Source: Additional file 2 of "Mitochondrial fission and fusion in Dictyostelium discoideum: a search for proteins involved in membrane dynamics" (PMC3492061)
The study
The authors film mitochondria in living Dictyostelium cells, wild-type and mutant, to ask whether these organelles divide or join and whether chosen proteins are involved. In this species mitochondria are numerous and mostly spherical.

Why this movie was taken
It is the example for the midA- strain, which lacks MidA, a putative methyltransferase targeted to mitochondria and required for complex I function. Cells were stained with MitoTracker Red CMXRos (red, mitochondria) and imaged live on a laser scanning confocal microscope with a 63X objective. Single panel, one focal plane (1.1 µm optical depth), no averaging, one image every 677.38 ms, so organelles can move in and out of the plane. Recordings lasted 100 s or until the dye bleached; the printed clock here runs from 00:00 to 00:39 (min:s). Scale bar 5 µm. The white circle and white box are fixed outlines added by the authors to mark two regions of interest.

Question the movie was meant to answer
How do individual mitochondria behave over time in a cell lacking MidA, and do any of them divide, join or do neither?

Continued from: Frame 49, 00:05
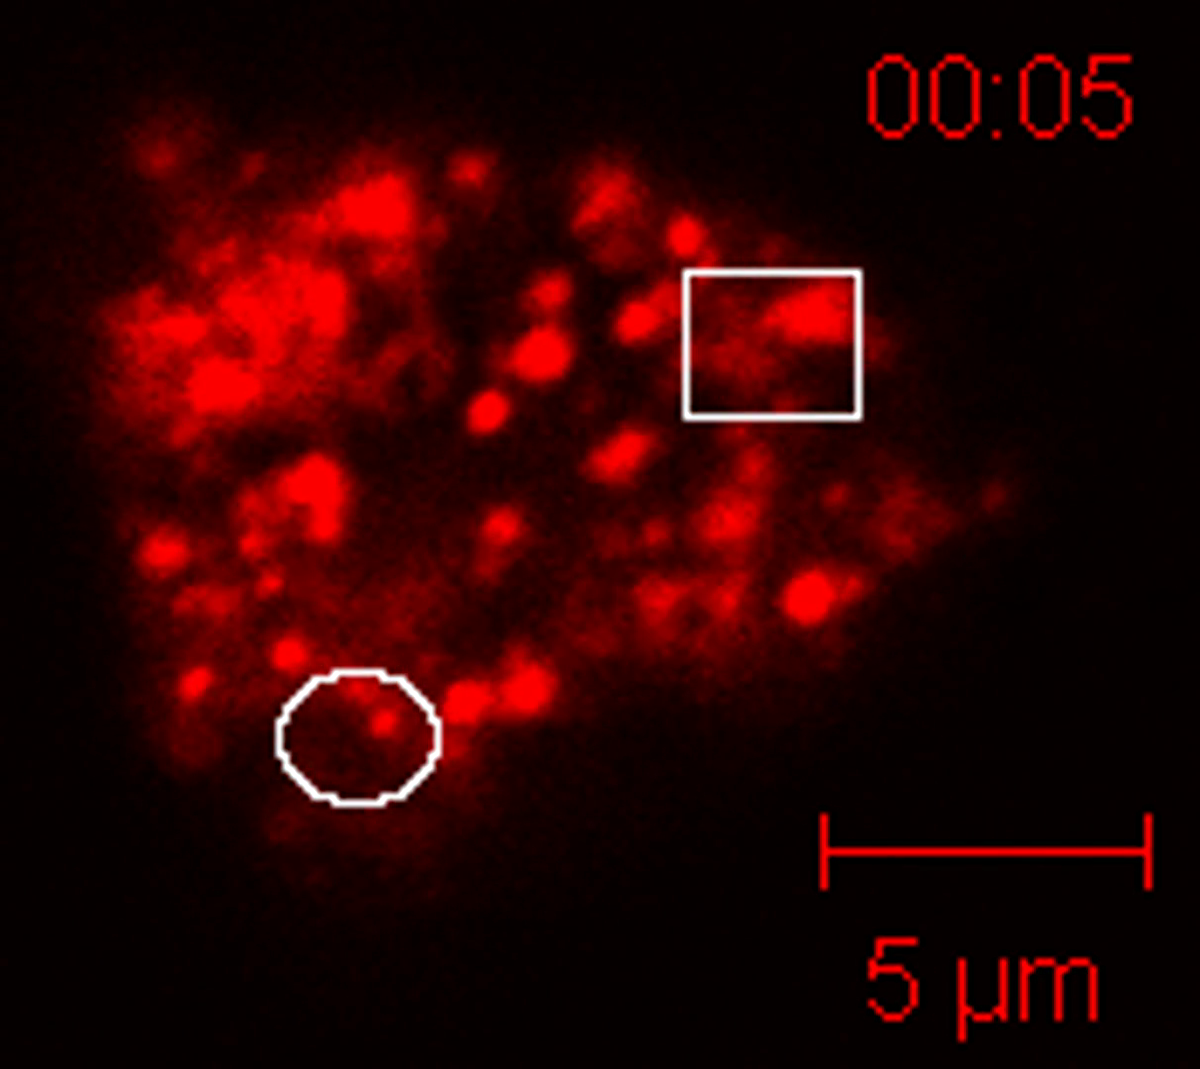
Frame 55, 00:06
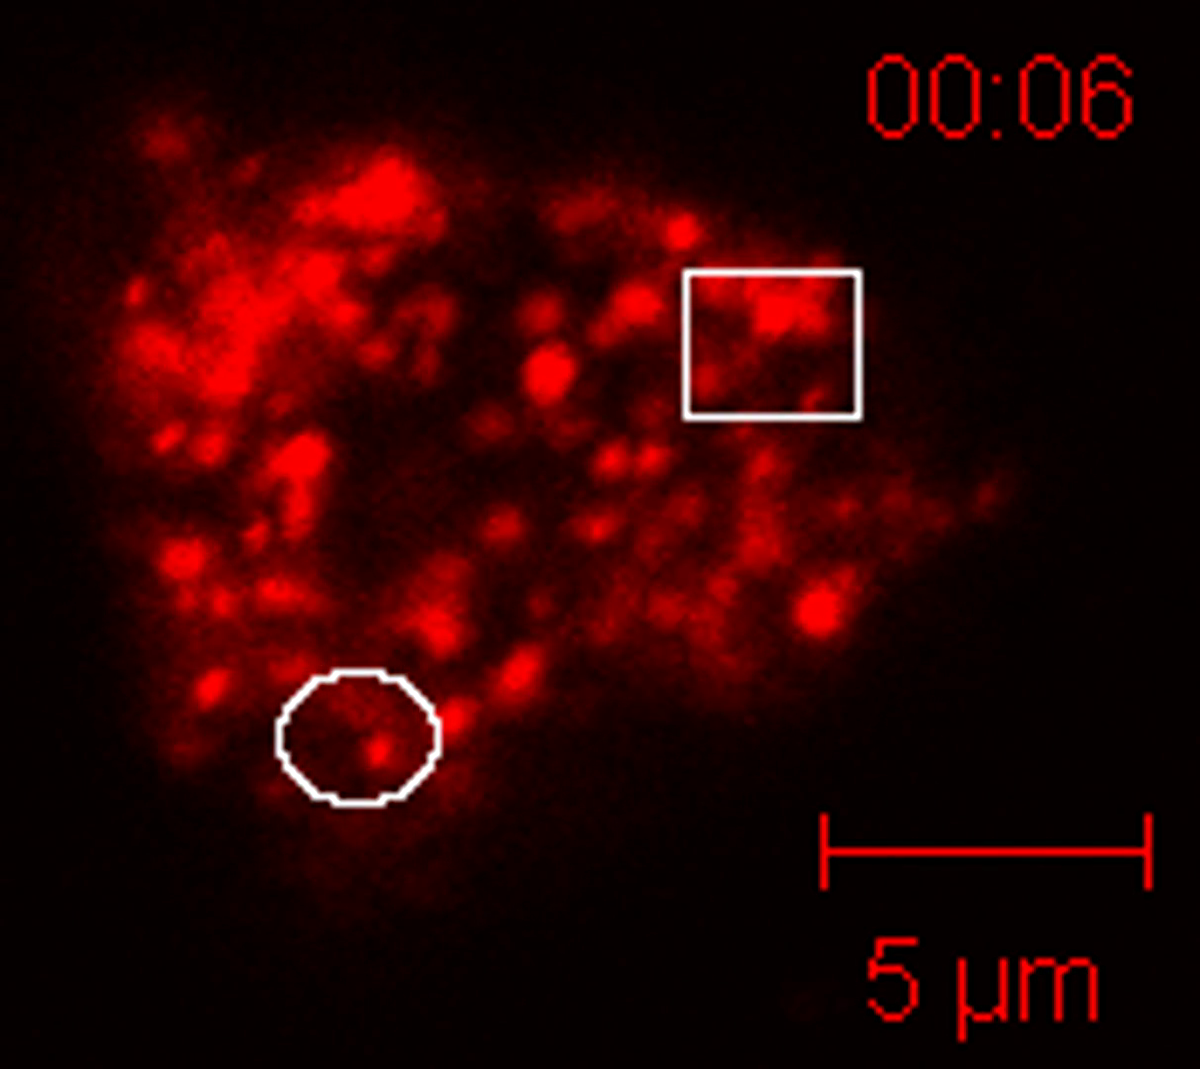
The MidA-deficient cell now offers a cleaner division candidate: below and beside the box, an oval mitochondrion about 1 µm long gives way to two small round bodies, about 0.6 µm apart, centred almost where it lay. Fission would look like this, but both bodies are dimmer, so two touching mitochondria tilting apart, or newcomers replacing one that left focus, fit as well. Whether they now travel independently will help.

Elsewhere, contact dissolves without fusion. The two mitochondria beside the circle part again, confirming that they had only touched. Near the centre, the round mitochondrion moves about 0.35 µm while its lower neighbour fades and its upper one dims, both probably leaving focus. Near the pointed end, the small neighbour dims but stays beside its larger partner as both shift.

The box's elongated body moves inward and looks unevenly bright, favouring overlap over a fused organelle. The circle's mitochondrion moves deeper inside, unchanged in form.

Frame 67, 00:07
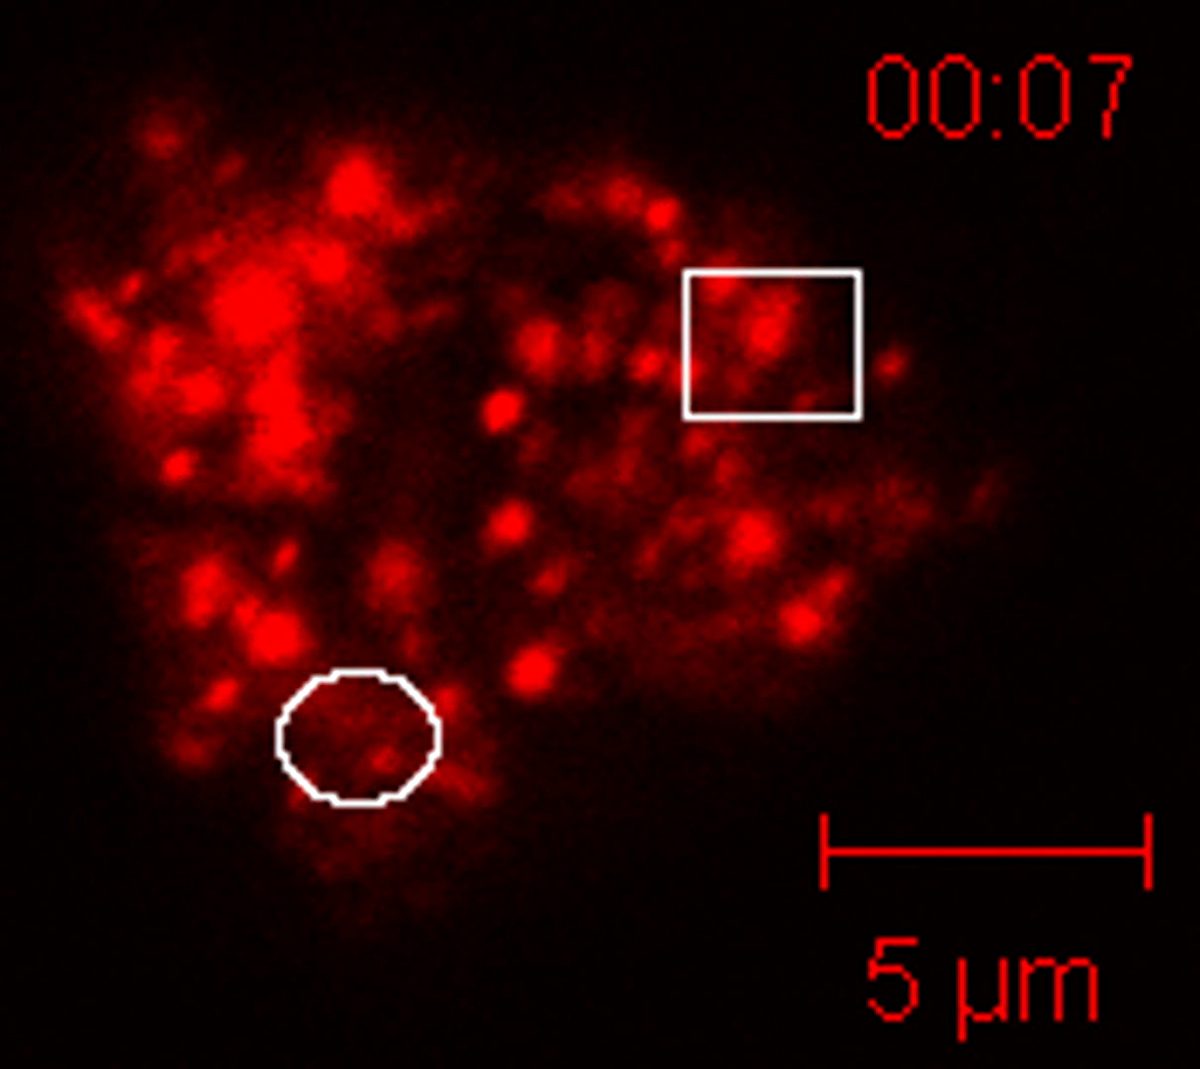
The cell keeps moving mitochondria through the focal plane, and this removes its best division candidate. The two small bodies beside the box shift slightly, fade together and blur into haze, so they probably left focus as neighbours. Whether they were daughters or touching strangers stays unknown, since they never visibly travelled apart.

Near the centre, the round mitochondrion dims as a faint neighbour below it brightens, probably one leaving and one entering focus. Another, farther below, has barely moved, so some mitochondria still seem tethered. On the blunt side, the mitochondria briefly form two stacked, elongated bodies, then one tall mass. Fusion would look like this, but crowding and saturation can merge outlines, as earlier masses here did.

Near the pointed end, the small mitochondrion brightens again, still abutting its larger partner; such persistence favours attachment, or a constricted organelle, over chance contact. The box's body is now rounder and dimmer, with a small mitochondrion newly visible outside; no link is proven. The circle's mitochondrion barely moves and fades.

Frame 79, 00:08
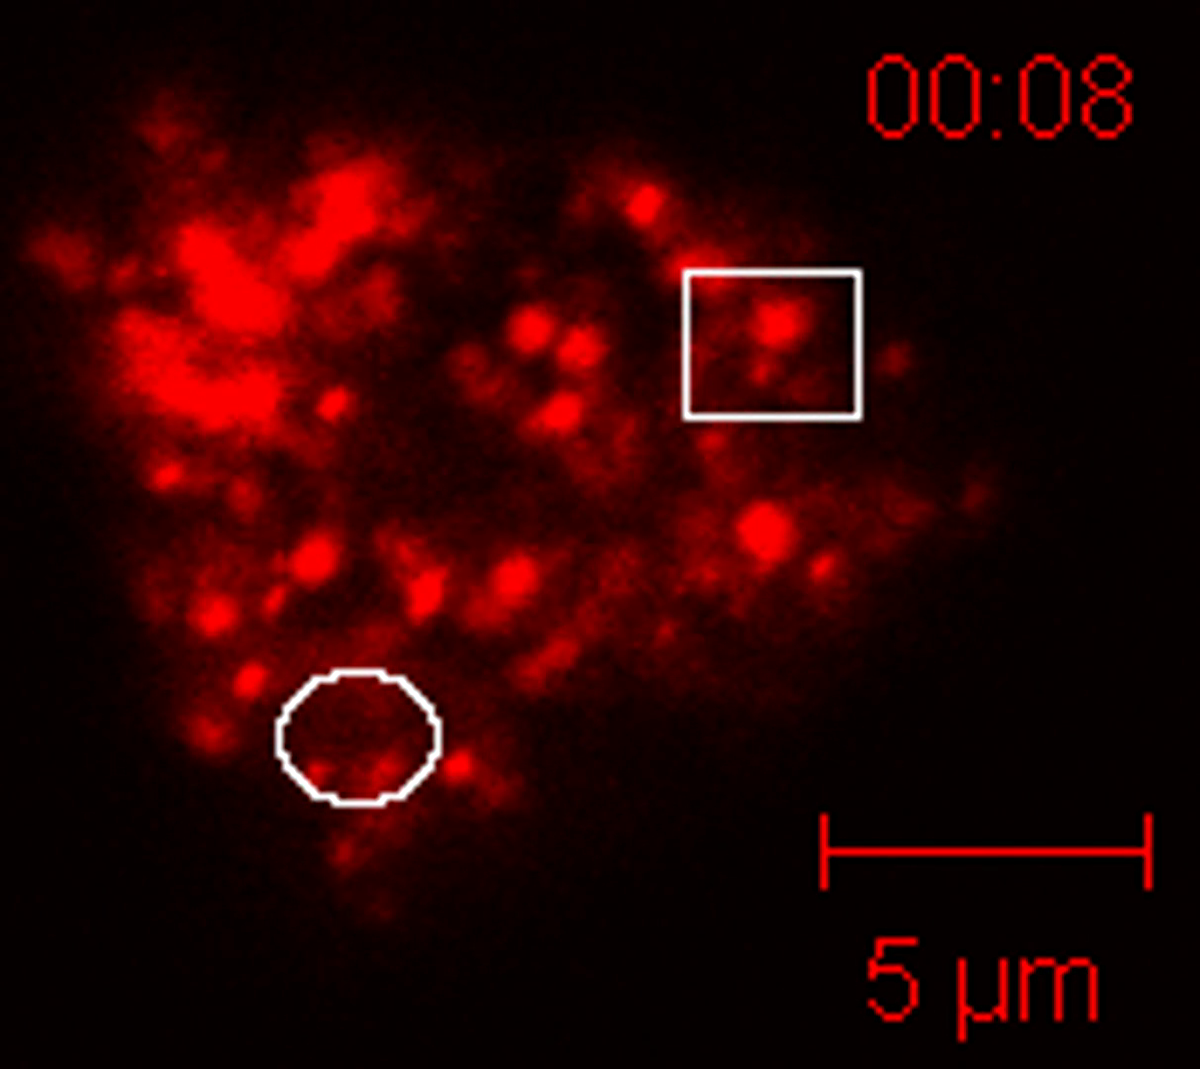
The MidA-deficient cell keeps rearranging its mitochondria, and bodies that look joined soon come apart. On the blunt side, the tall mass spreads into a broad cluster and then lobed groups, which favours crowding over the fusion considered last time. Near the centre, two mitochondria briefly line up as a chain, then sit side by side with separate outlines.

The best new division candidates are below the centre and in the box. Below the centre, a round mitochondrion gives way to a curved, knobbly chain, then to a round body and a dim elongated one over 1 µm apart. In the box, an oblong body with a small knob becomes a round mitochondrion with a faint, separate partner. Fission fits both, but so do touching mitochondria parting.

Near the pointed end, the larger partner of the small mitochondrion fades out, probably by tilting or leaving focus, so that attachment stays unresolved; another large mitochondrion now lies about 1 µm from the small one, a new neighbour rather than the old partner. Mitochondria that had seemed held are also displaced or lost, so any tethering is probably brief. A second faint mitochondrion enters the circle.

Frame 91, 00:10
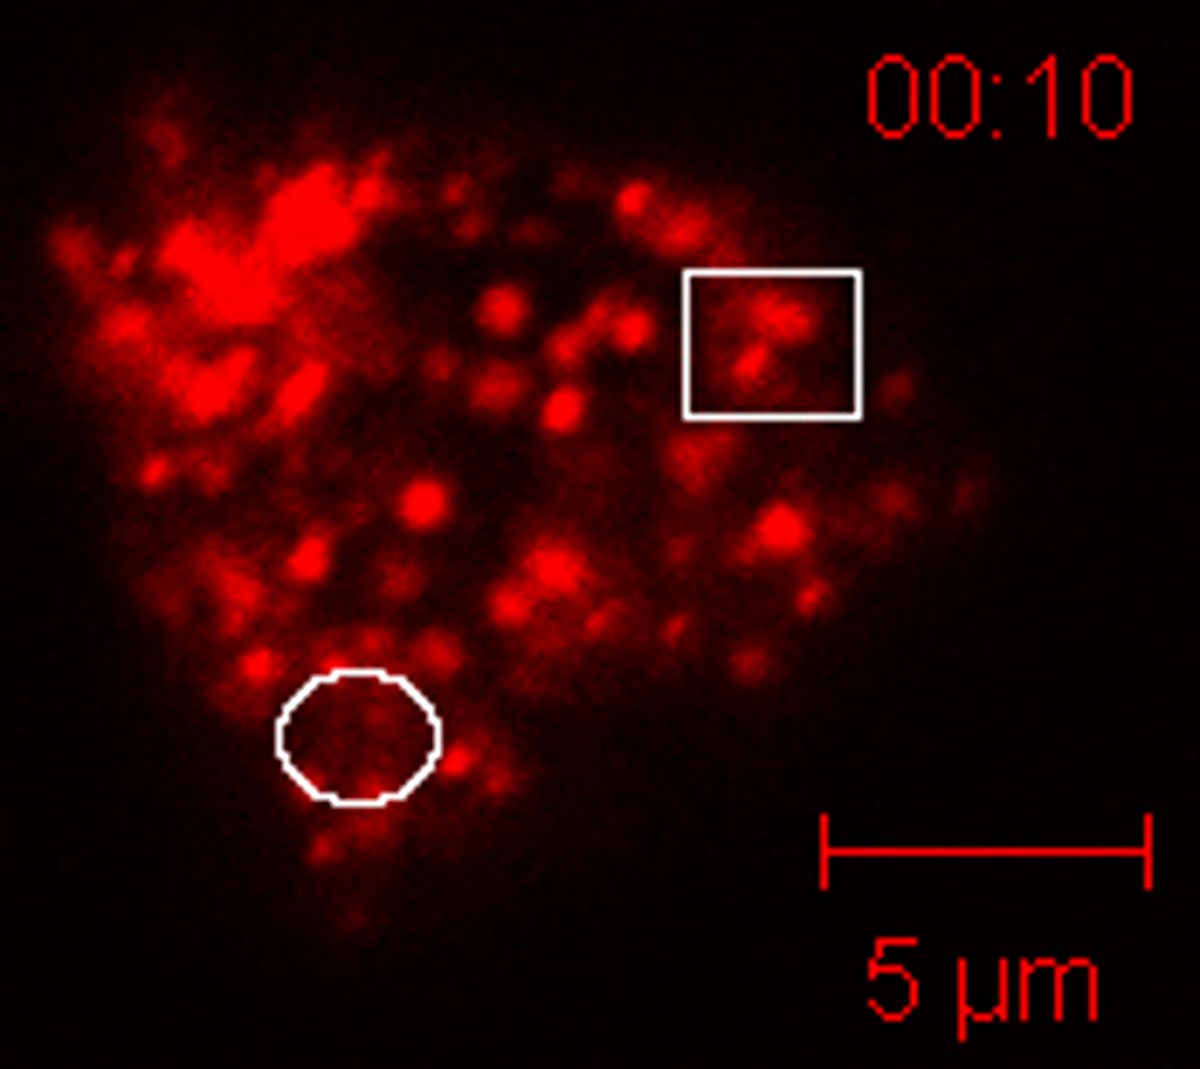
The MidA-deficient cell's mitochondria keep touching and parting, and again contact imitates joining. Near the centre, two separate round mitochondria line up into one short rod with a dim tail, then within one imaging step the lower one is round and separate again, beside a small knobbly chain. Their apparent independence favours end-to-end contact. Brief fusion followed by fission, known in mammalian cells, cannot be excluded without a marker of content mixing.

In the box, the faint partner brightens while staying about 0.8 µm from the other mitochondrion, which dims and broadens. It probably came into focus rather than growing or moving away, which weakens the earlier division candidate. Below the centre, the suspected daughters can no longer be followed, and a broad body resolves into two unequal lobes.

A round mitochondrion appears in the interior, probably carried about 0.8 µm inward. On the blunt side, a bar-shaped mass breaks into separate ovals, again pointing to crowding. The circle's mitochondria mostly fade.

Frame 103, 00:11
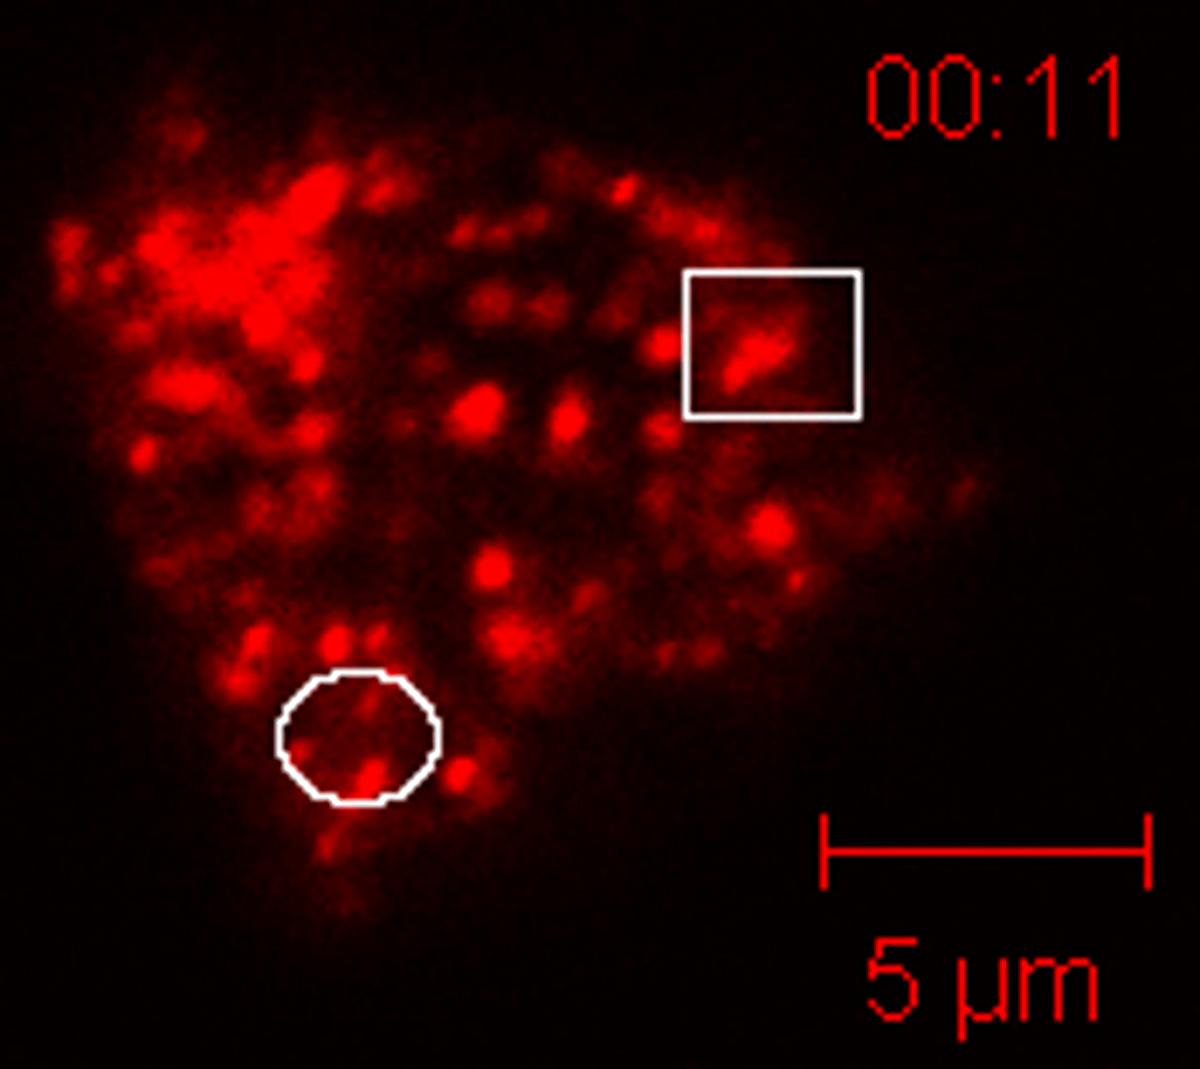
The MidA-deficient cell still moves individual mitochondria fast: the round one carried inward earlier shifts only about 0.25 µm, then apparently about 1.2 µm toward a blurred neighbour within one imaging step. If it is the same organelle, roughly 1.8 µm/s fits motor-driven runs between pauses, while the large mitochondrion near the pointed end moves under 0.2 µm.

Of the pair suspected of brief fusion, only the lower mitochondrion can still be followed. It stays round and separate, while the knobbly chain that took in the upper one gives way to spaced bodies, as touching mitochondria would on parting, though division remains possible. A different, dim neighbour about 1.1 µm from the lower one brightens, probably by entering focus, and now stands about 1.4 µm away with its own outline.

In the box, two bodies become a dim branched cluster, then one uneven, elongated body, a joining candidate that overlap could mimic. Below the centre, two lobes become one, but near the lower lobe's former site, so the upper probably left focus. A small mitochondrion brightens inside the circle, with fainter ones nearby.

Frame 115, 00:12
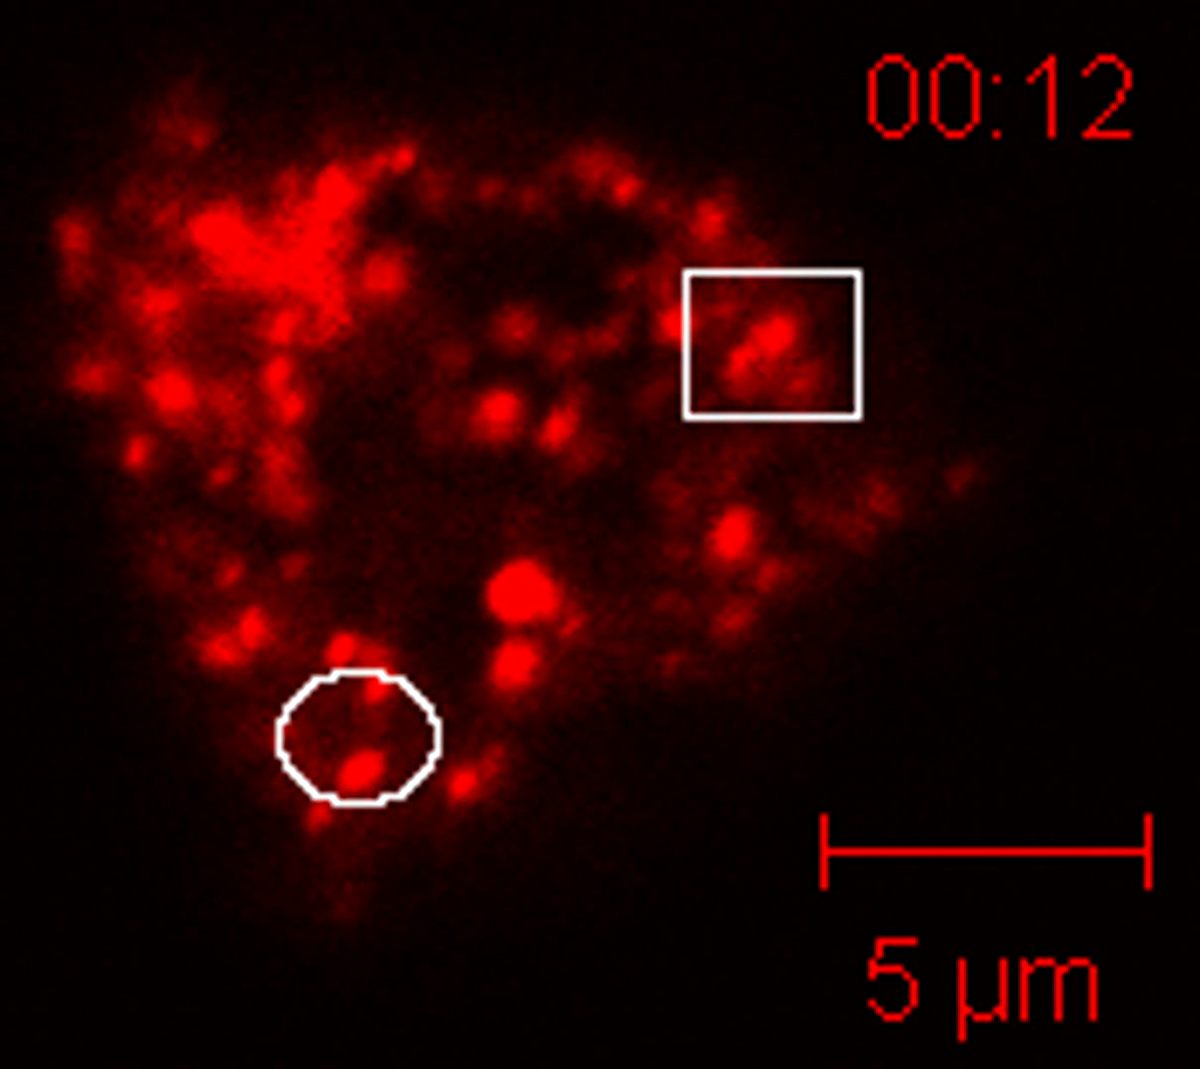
The MidA-deficient cell shows its mitochondria approaching and even travelling together without evidence that they merge. Near the centre, the two round mitochondria that now form a pair close from about 1.4 to 1 µm, yet keep two outlines. Near the pointed end, the large mitochondrion moves about 0.6 µm toward the cell interior and the small one beside it about 0.4 µm the same way, keeping a gap of about 0.8–0.9 µm between centres. This large one is a newer neighbour, not the partner that faded earlier, so shared local flow explains their common motion better than a physical link.

Below the centre, two bodies give way to one bright mitochondrion over a dim one; then, within one imaging step, the upper site holds a round body about 1.1 µm wide. Growth is far too slow to explain this, so a larger mitochondrion probably entered focus; fusion is possible but unproven.

In the box, the elongated joining candidate resolves into unequal lobes, favouring overlap. On the blunt side, a round body separates from the mass, then the outlines merge again, as crowding predicts. The circle's mitochondrion briefly looks elongated, then oval, probably from a neighbour passing or its own tilting.

